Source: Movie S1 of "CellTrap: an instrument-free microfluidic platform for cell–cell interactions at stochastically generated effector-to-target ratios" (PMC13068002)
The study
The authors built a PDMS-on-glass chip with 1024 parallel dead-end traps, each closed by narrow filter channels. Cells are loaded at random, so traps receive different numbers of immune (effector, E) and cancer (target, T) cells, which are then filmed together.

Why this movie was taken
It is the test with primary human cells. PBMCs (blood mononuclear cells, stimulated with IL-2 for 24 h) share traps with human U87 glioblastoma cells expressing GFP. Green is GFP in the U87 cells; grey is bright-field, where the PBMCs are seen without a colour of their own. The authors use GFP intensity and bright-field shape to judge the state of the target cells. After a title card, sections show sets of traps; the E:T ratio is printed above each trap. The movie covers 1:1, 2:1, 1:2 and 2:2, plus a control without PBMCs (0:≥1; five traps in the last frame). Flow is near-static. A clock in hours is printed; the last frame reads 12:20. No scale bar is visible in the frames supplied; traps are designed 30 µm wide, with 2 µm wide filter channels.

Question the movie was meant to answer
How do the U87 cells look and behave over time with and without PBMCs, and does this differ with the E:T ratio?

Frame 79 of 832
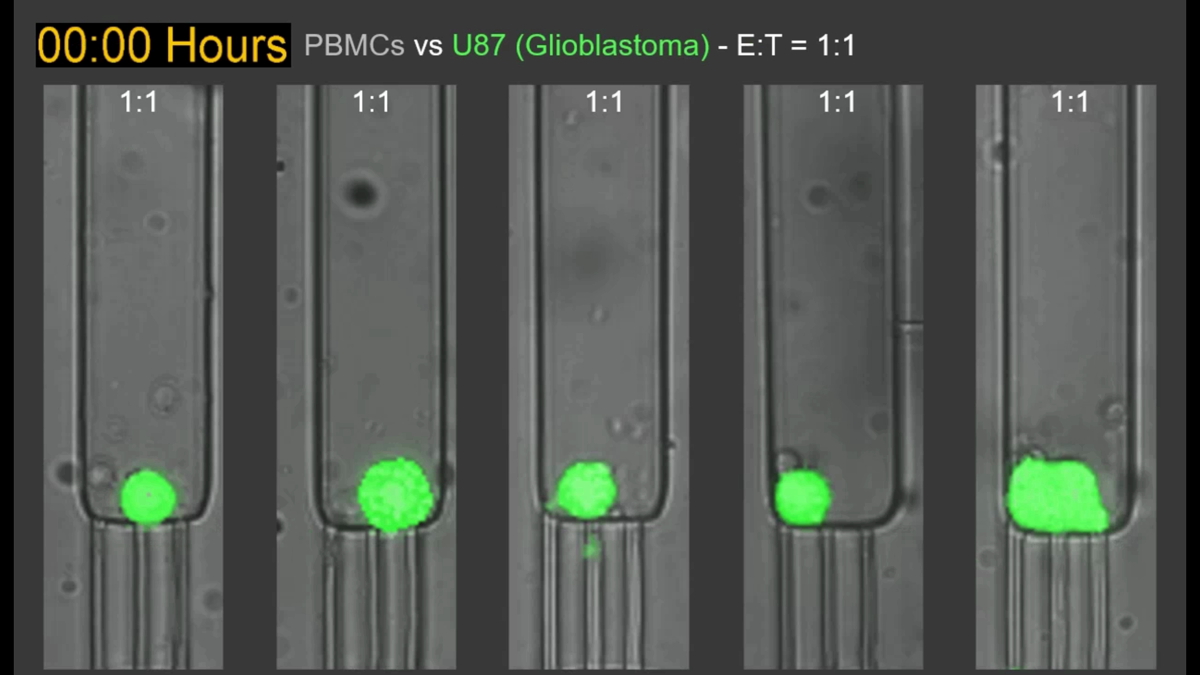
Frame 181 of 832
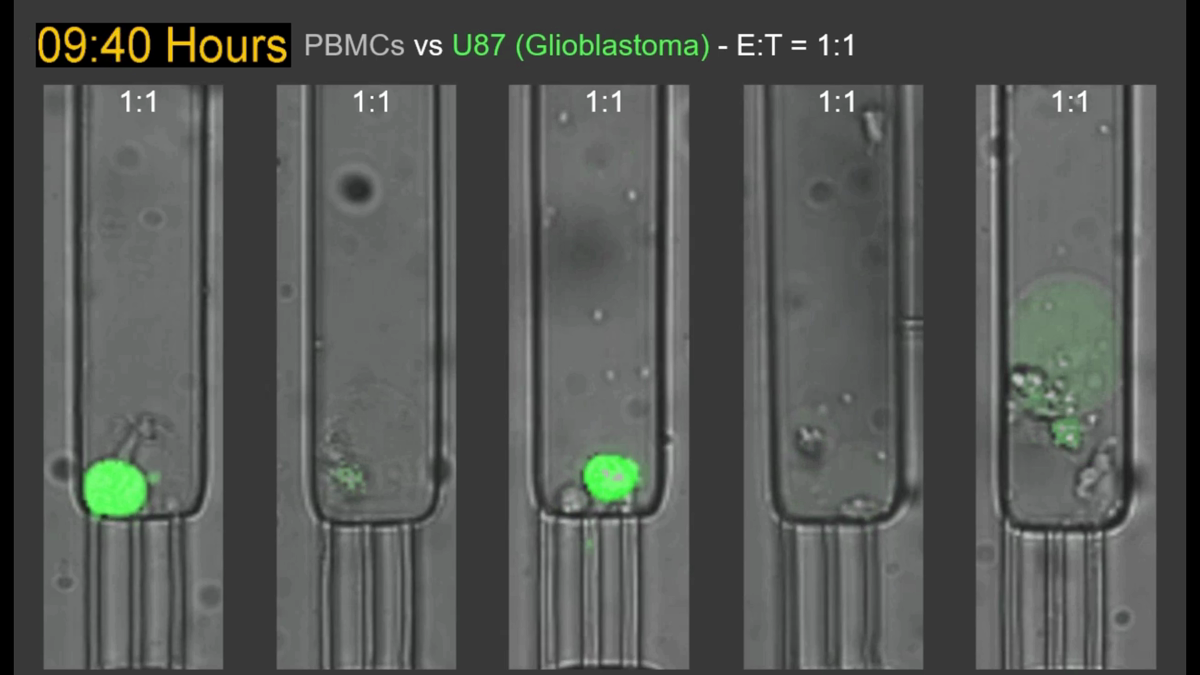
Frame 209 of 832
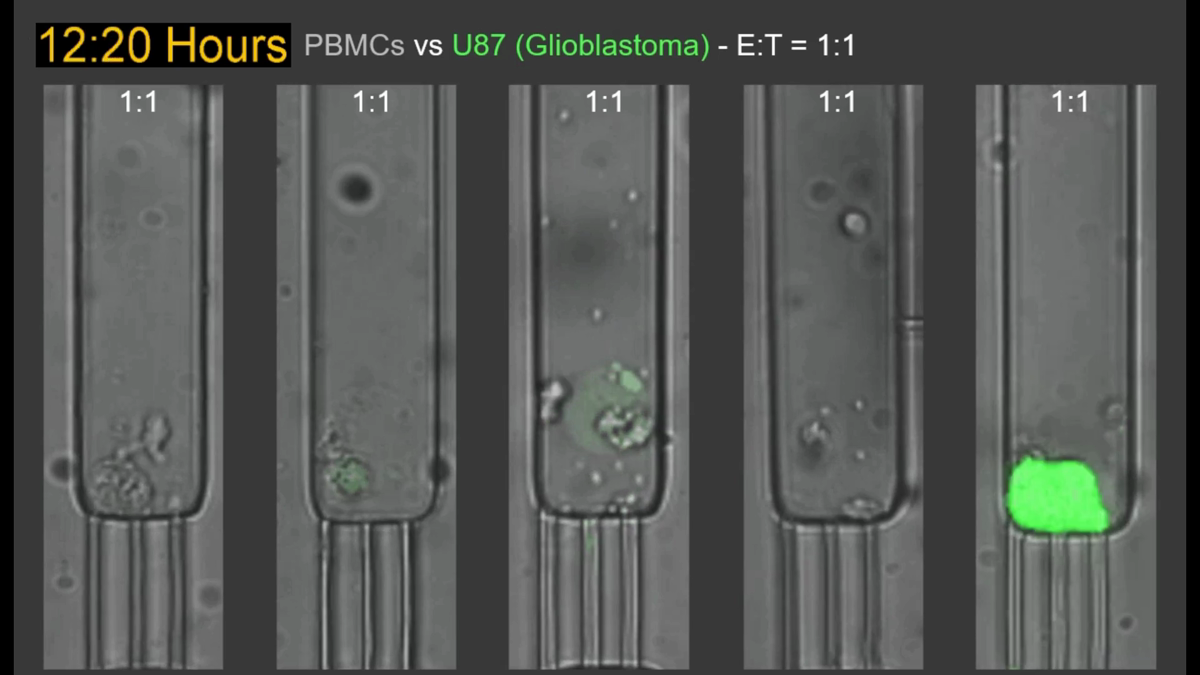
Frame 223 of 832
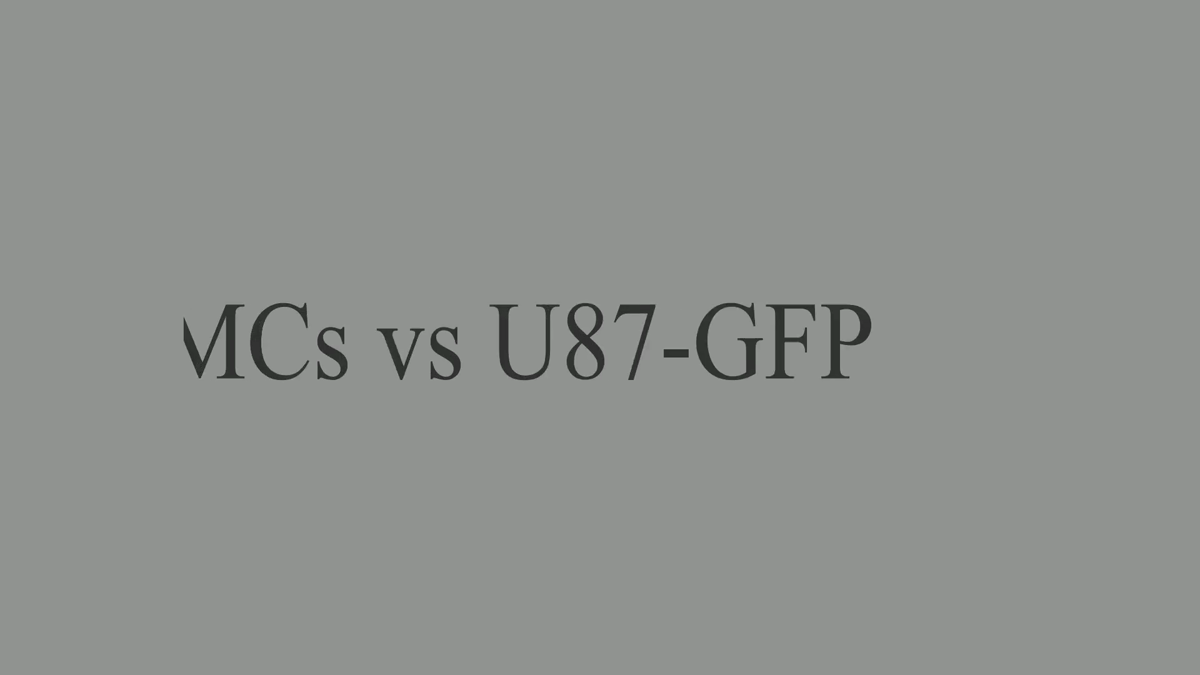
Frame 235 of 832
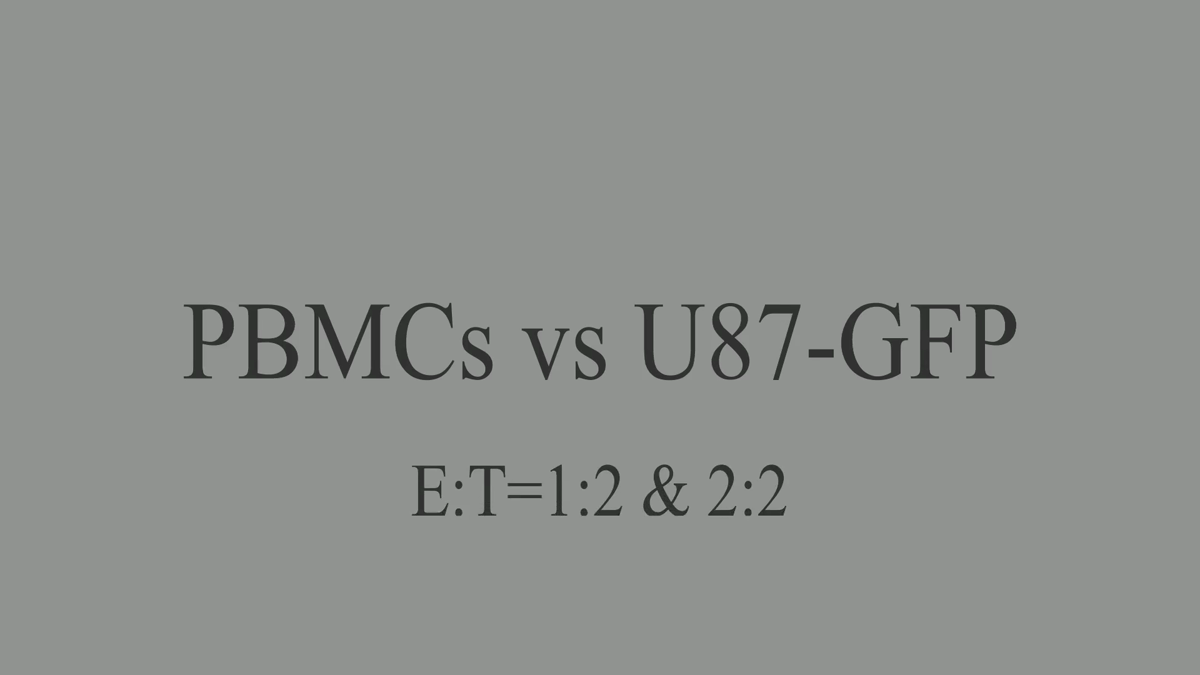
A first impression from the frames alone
A burst-looking balloon keeps some GFP behind a sharp round edge for more than 4 h. Seen: the target is a trap-wide sphere with moderate GFP at 07:00. It is paler at 09:20 but still a sharply bounded GFP-positive sphere at 11:40. Established: free GFP (about 27 kDa) should pass through open perforin or gasdermin-D pores, and diffusion would empty a cell in far less than hours. Inference: the first dimming may be largely dilution by swelling. Pores could have been few, transient or resealed, leaving a slowly leaking giant vesicle. GFP loss would then be a late and indirect readout of the hit, which matters for any time of death scored from GFP.

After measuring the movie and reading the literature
Ballooned dying tumour cell leaks GFP over hours
One glioblastoma cell sharing a trap with a blood immune cell swelled into a trap-wide balloon and then lost its green protein slowly over more than five hours, at a rate that appeared to slow down, while some neighbouring targets emptied within about 40 minutes and one hardly leaked at all.

The decisive tests, a death dye, dextrans of several sizes and bleaching of part of the balloon, cannot be run on this movie. What follows separates what is seen from what is inferred.

Seen: in one 1:1 trap a U87 cell blebs, rounds up and by 06:20 is a balloon across the trap. From 06:40 the display is no longer clipped. The lumen then falls from 97 to 13 grey levels by 12:00, always above the medium outside, behind a side edge that does not move. The bright-field rim is still closed at the end. The observation is confirmed.

The first reader proposed early dilution and then slow leakage. Swelling of about 2.7-fold in volume before 06:20 could dilute the signal, but clipping hides it. Later, size changes little while integrated GFP drops about five-fold, so signal is lost, not just spread out. Bleaching is unlikely because a swollen, unclipped target elsewhere in the movie lost only about a fifth over nine and a half hours. Against me, a detached fragment also dimmed, and controls are too variable to prove stability.

Inferred: the envelope is a weak barrier, at first equal to one hole about 8 nm in radius. I first called this leak constant. The check does not bear that out: a leak that slows, or a fast and a slow pool, fits slightly better. Partial resealing is therefore possible. The pore, the killer and the time of death are untested.

Counts: of 15 co-culture traps in S1, 4 contain a swollen target with e-time above 1 h (1:1 trap 5; 2:1 traps 2, 3, 4), 1:1 trap 2 takes 0.5-0.8 h, and 2 fall to a tenth in about 0.6 h (1:2 trap 1; 2:1 trap 5, clipped at start). In 1:1 trap 1 the signal is gone within one 20-min step. None of 5 control traps balloons. NK92 targets in S2 form similar balloons, but cannot be timed.

The paper already reports gradual weakening, bloating and GFP persisting after damage, without leak curves. Its caption, 'after 5 hours' in all five traps, is earlier than GFP loss in two of them. The nearest opened paper, PMC9043813, shows sudden GFP loss with swelling in secondary necrosis; ballooned corpses retaining protein are known too. What remains new is one well-followed slow leak and its spread among neighbours: useful for scoring death from GFP, but from few cells in compressed images.

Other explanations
1. Dilution by swelling alone: diameter rises 91 to 127 px before 06:20 (about 2.7-fold volume), hidden by clipping, so it may explain the first dimming; it cannot explain the later 5-fold integrated loss. About 5% as main cause after 06:20.
2. Partial resealing or a slowing leak: fits as well as or better than a constant leak. A variant of the best explanation, about 40% within it.
3. Mobile plus bound or autofluorescent pool: two exponentials fit equally well; flat late profile argues against membrane-bound GFP. About 40% within it. A global display offset is unlikely: medium outside reads about 0-2 and the 1:1 trap 2 lumen falls to 3.
4. Photobleaching: opposed by 2:1 trap 3; controls give weak support because they are partly clipped and change shape. About 5%.
5. GFP quenching or proteolysis inside the corpse: not excluded, about 10%. A detached fragment also fell from 59k to 37k between 06:00 and 08:20, partly clipped and moving, so it does not clear this rival or bleaching.

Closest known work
Nearest opened: PMC9043813. CTL targets with a soluble GFP/RFP sensor; secondary necrosis is a sudden drop in fluorescence with a volume increase. Same: swelling and loss of soluble fluorescent protein after killer contact. New here: one swollen target that loses it over hours, with size and lumen signal measured.
PMC9754625 (opened): ballooned dead macrophages retain LDH with glycine or without NINJ1. Same: ballooned corpses hold large protein. Differs: inhibitor or knock-out, bulk LDH.
PMC10657445 (opened): NINJ1 loss cuts LDH release but not Sytox entry in secondary necrosis; swelling activates NINJ1.
PMC10611922 (opened): pyroptotic cells release soluble proteins but keep organelles within a boundary.
PMC12401683 (opened): NINJ1 and apoptotic-body lysis.
PMC5216932 (opened): NK killing by FasL or granules; no leak data in passages read.
PMC5216131, PMC12182582: abstracts only.
Opened papers were read by keyword passages, so a curve in their figures could have been missed.

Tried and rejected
Withdrawn: my claim of a constant leak without resealing; models with a slowing leak or two pools fit slightly better. Dilution after 06:20: rejected by integrated GFP. Pure exponential: rejected (rms 4.75). Rim-bound residue: flat profiles speak against it. Detached fragment as bleach control: it dimmed by about 37% and then touched the balloon, so inconclusive and not in my favour. Controls as bleach reference: end at 52-99% of peak, one dipping below 50%, mainly with shape change, clipping and movement in and out of view, so they do not prove stable GFP. S2 decay: not measurable. Eight searches found no per-cell GFP leak curve for ballooned killer-cell targets. Not run because impossible here: PI, sized dextrans, FRAP, raw-image linearity.

